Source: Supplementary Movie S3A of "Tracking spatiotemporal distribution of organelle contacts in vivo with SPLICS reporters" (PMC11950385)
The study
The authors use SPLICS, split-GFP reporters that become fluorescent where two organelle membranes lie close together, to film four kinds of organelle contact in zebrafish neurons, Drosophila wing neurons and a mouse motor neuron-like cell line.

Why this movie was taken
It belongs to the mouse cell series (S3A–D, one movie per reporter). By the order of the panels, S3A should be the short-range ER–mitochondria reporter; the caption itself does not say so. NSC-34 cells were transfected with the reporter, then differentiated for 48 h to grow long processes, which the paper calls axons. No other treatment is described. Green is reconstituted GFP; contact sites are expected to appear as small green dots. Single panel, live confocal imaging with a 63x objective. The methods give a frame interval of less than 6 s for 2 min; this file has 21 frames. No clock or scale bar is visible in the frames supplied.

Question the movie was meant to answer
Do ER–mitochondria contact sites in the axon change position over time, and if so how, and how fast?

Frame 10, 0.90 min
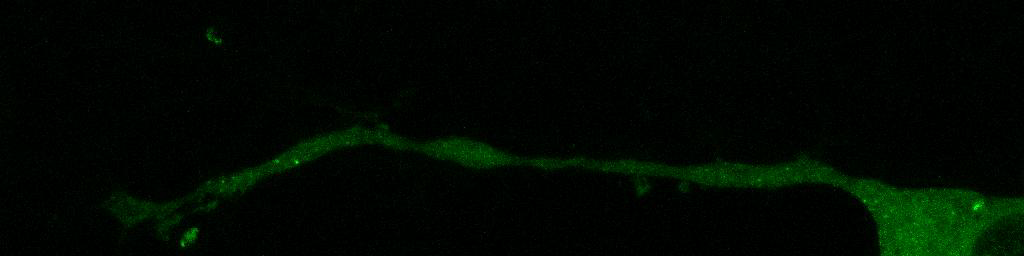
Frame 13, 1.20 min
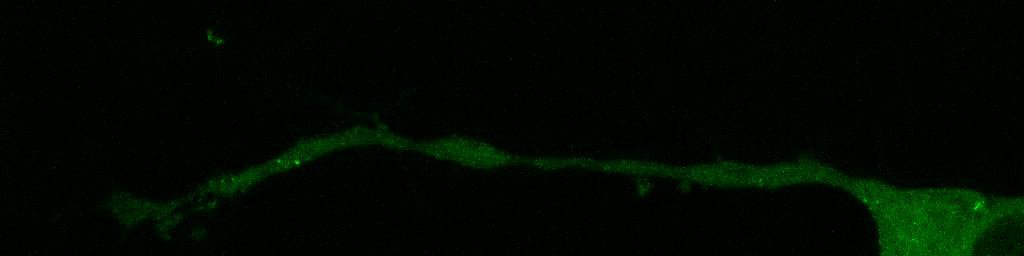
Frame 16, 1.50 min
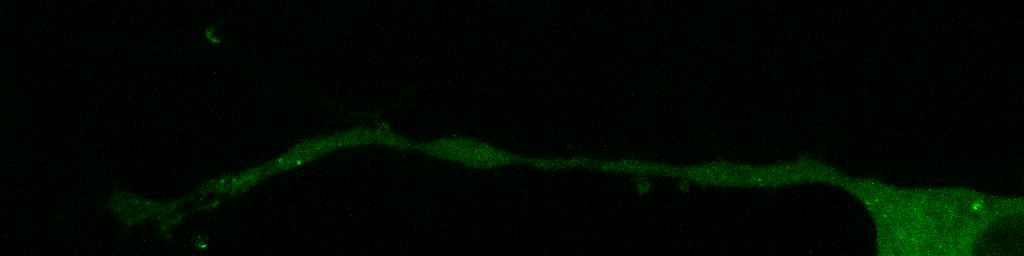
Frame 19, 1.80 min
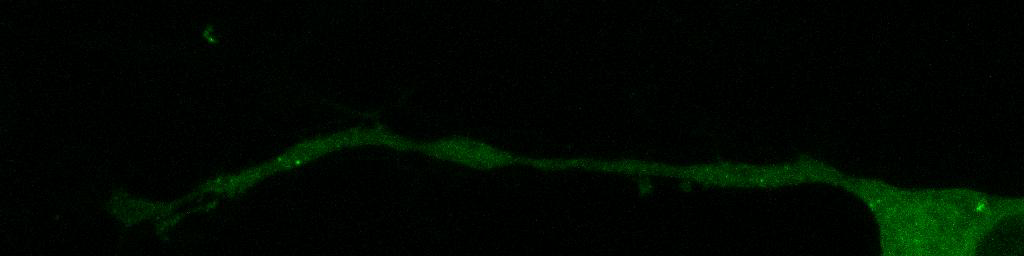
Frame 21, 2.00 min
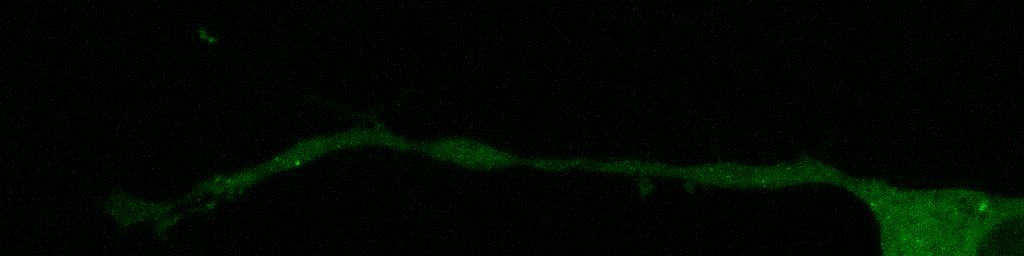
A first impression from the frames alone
A second contact leaves a long rest and heads soma-ward, closing on its neighbour. For about 1.3 min the margin dot and its partner keep a constant gap. From about 1.30-1.40 min the margin dot moves soma-ward in nearly every frame until 1.90 min, and the gap shrinks to roughly 60% or less. The margin and the partner shift by clearly less, so drift of the soma explains only part of it. The movement begins a few frames before the clear shift of the soma cluster. The earlier summary counted only one mobile contact, the tip-ward runner; this would be a second, going the other way after a long pause. Inference: a docked organelle may have been released onto a retrograde motor, or the dot may be sliding along cortical ER. Because it starts first, it need not be a passive result of the soma shift. Whether the pair merges is unresolved, as the partner is too faint at 2.00 min.

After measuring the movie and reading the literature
Edge dot creeps soma-ward; not clean transport
In one nerve-like cell, one of 11 trackable contact dots near the cell body wandered back and forth along the cell edge and then crept about one micrometre toward the body in 40 seconds, coming nearer to a neighbouring dot without merging and moving more slowly than the moving contacts the authors plotted.

What cannot be tested comes first: there is no mitochondrial or ER marker and no inhibitor, and this is one event in one cell. Cause and mechanism are therefore inference.

At the base of the process of this NSC-34 cell, a bright punctum sits against the concave edge, with a fainter one about 11 px deeper. I tracked both and registered each frame to the local edges with the dots masked.

The late movement is real. By frame 20 the edge dot has moved 7.3 px right and 4.3 px down; the edges explain 2.6 and 0.7 px. With seven different registration regions the dot's residual in frames 18-20 is 3.8-5.2 px and the partner's 0.4-1.3 px. Among 11 trackable puncta in the hillock and soma, it is the only one to move 4 px or more. Stage drift is ruled out.

Several parts of the description fail. The dot was not resting: it went soma-ward to frame 6 and back by frame 13, so the last run is partly a return swing. The gap shrank to 68% at its smallest, not 60%. The dot steps back at frames 17 and 21. A weak partner peak persists in frame 21, about 8.5 px away, so there is no sign of merger.

Release onto a retrograde motor is not supported, though not excluded. The dot covers about 1.1 um in 42 s, near 0.025 um/s (scale from Fig. 6A). The paper's mean for moving ER-mitochondria dots is 0.178 um/s, and the lowest plotted points lie near 0.06. Shuffling and sign-flipping its own steps gives as large an excursion about 10% of the time. A walk built from its earlier steps does so about 1% of the time, uncorrected for picking this dot; that result, and its being 1 of 11, speak against plain wandering.

The cell was also deforming: nucleus edge, soma texture and proximal process shift soma-ward unequally, and faint texture just behind the dot may have slid with it (r = 0.47). Margin sliding is a live rival. 'Starts first' holds against the nearby edge, which shifts clearly only from frame 19, but less well against one proximal-neurite box.

In the one other movie with a usable hillock, S3C, a different reporter, 3 of 10 puncta show displacements this large; these tracks were not checked by eye.

The source paper reports two-directional contact movement in these cells but does not show this dot. Earlier SPLICS work (PMC7699637) leaves open which organelle moves. What remains new is small: one contact's slow repositioning at the hillock edge.

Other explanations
1. Active directed retrograde run or undocking onto dynein: about 0.15. For: soma-ward, mostly same-signed late steps, 1 of 11 puncta. Against: very slow, only about 1 um, wanders beforehand. Microtubule polarity unknown; motor test not possible.
2. Passive shear of the thin margin layer while the soma is pulled right: about 0.15. For: soma, nucleus edge and proximal process shift unequally, about 2.6-6 px by frames 20-21; the strip just tip-ward of the dot correlates best at about +4.5 px (r = 0.47), with faint puncta about 10-14 px behind; the residual is smallest (3.8 px) against the nucleus edge. Against: weak correlation; strips soma-ward and further distal stay within about 0.5 px; a dim margin spot ahead, near (870, 208), stays put until about frame 18.
3. Identity switch to, or blending with, that dim spot: about 0.07. It is present from frame 1 (contrast about 17-34) and lost after frame 18 as the dot comes within about 4-5 px; the dot's fitted width rises from about 1.3 to 1.7 px, so blending may add 1-2 px. The bright dot still advances continuously.
4. Rigid stage or cell drift only: about 0.01. Refuted by 7 of 7 registration regions.
Remainder, about 0.02: other or unresolved.

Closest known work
Nearest: PMC11950385, the source (opened): moving ER-MT SPLICS dots in this cell type, both directions. Left as new: only that one dot at the hillock margin wanders and then creeps about 1 um relative to its local surroundings.
PMC7699637 (opened at passages): moving short- and long-range ER-MT SPLICS dots in HeLa, zebrafish and hippocampal neurons; the authors cannot tell whether the mitochondrion slides on ER or the reverse. Same ambiguity, different cells.
PMC7896009 (opened at passages): retrograde mitochondrial transport to the cell body in zebrafish axons; the directed process invoked by the first reader, studied with labelled mitochondria, unlike this 1 um creep.
PMC5544698 (abstract only): bulk translocation of neurites carrying docked mitochondria; a precedent for passive movement, but forward during elongation.
PMC8302662 (abstract only): ER-lysosome contacts in a pre-axonal region; similar location, different contact.

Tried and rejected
Pure drift: rejected with 7 registration regions. Identity switch: peak lists and kymograph make it unlikely, but late blending with a dim fixed spot is possible. Merger in frame 21: the 1.5 px gap was a fit failure. Margin-layer shear: weak one-sided correlation, left open. Registration boxes 'thick', 'tip branch' and 'spines' were unstable and not used. First registration and kymograph attempts failed with code errors. Wide-field tracker gives likely edge-noise tracks, e.g. (880, 233) to (882, 243), so its counts in a check are upper bounds. Supplement images could not be opened.

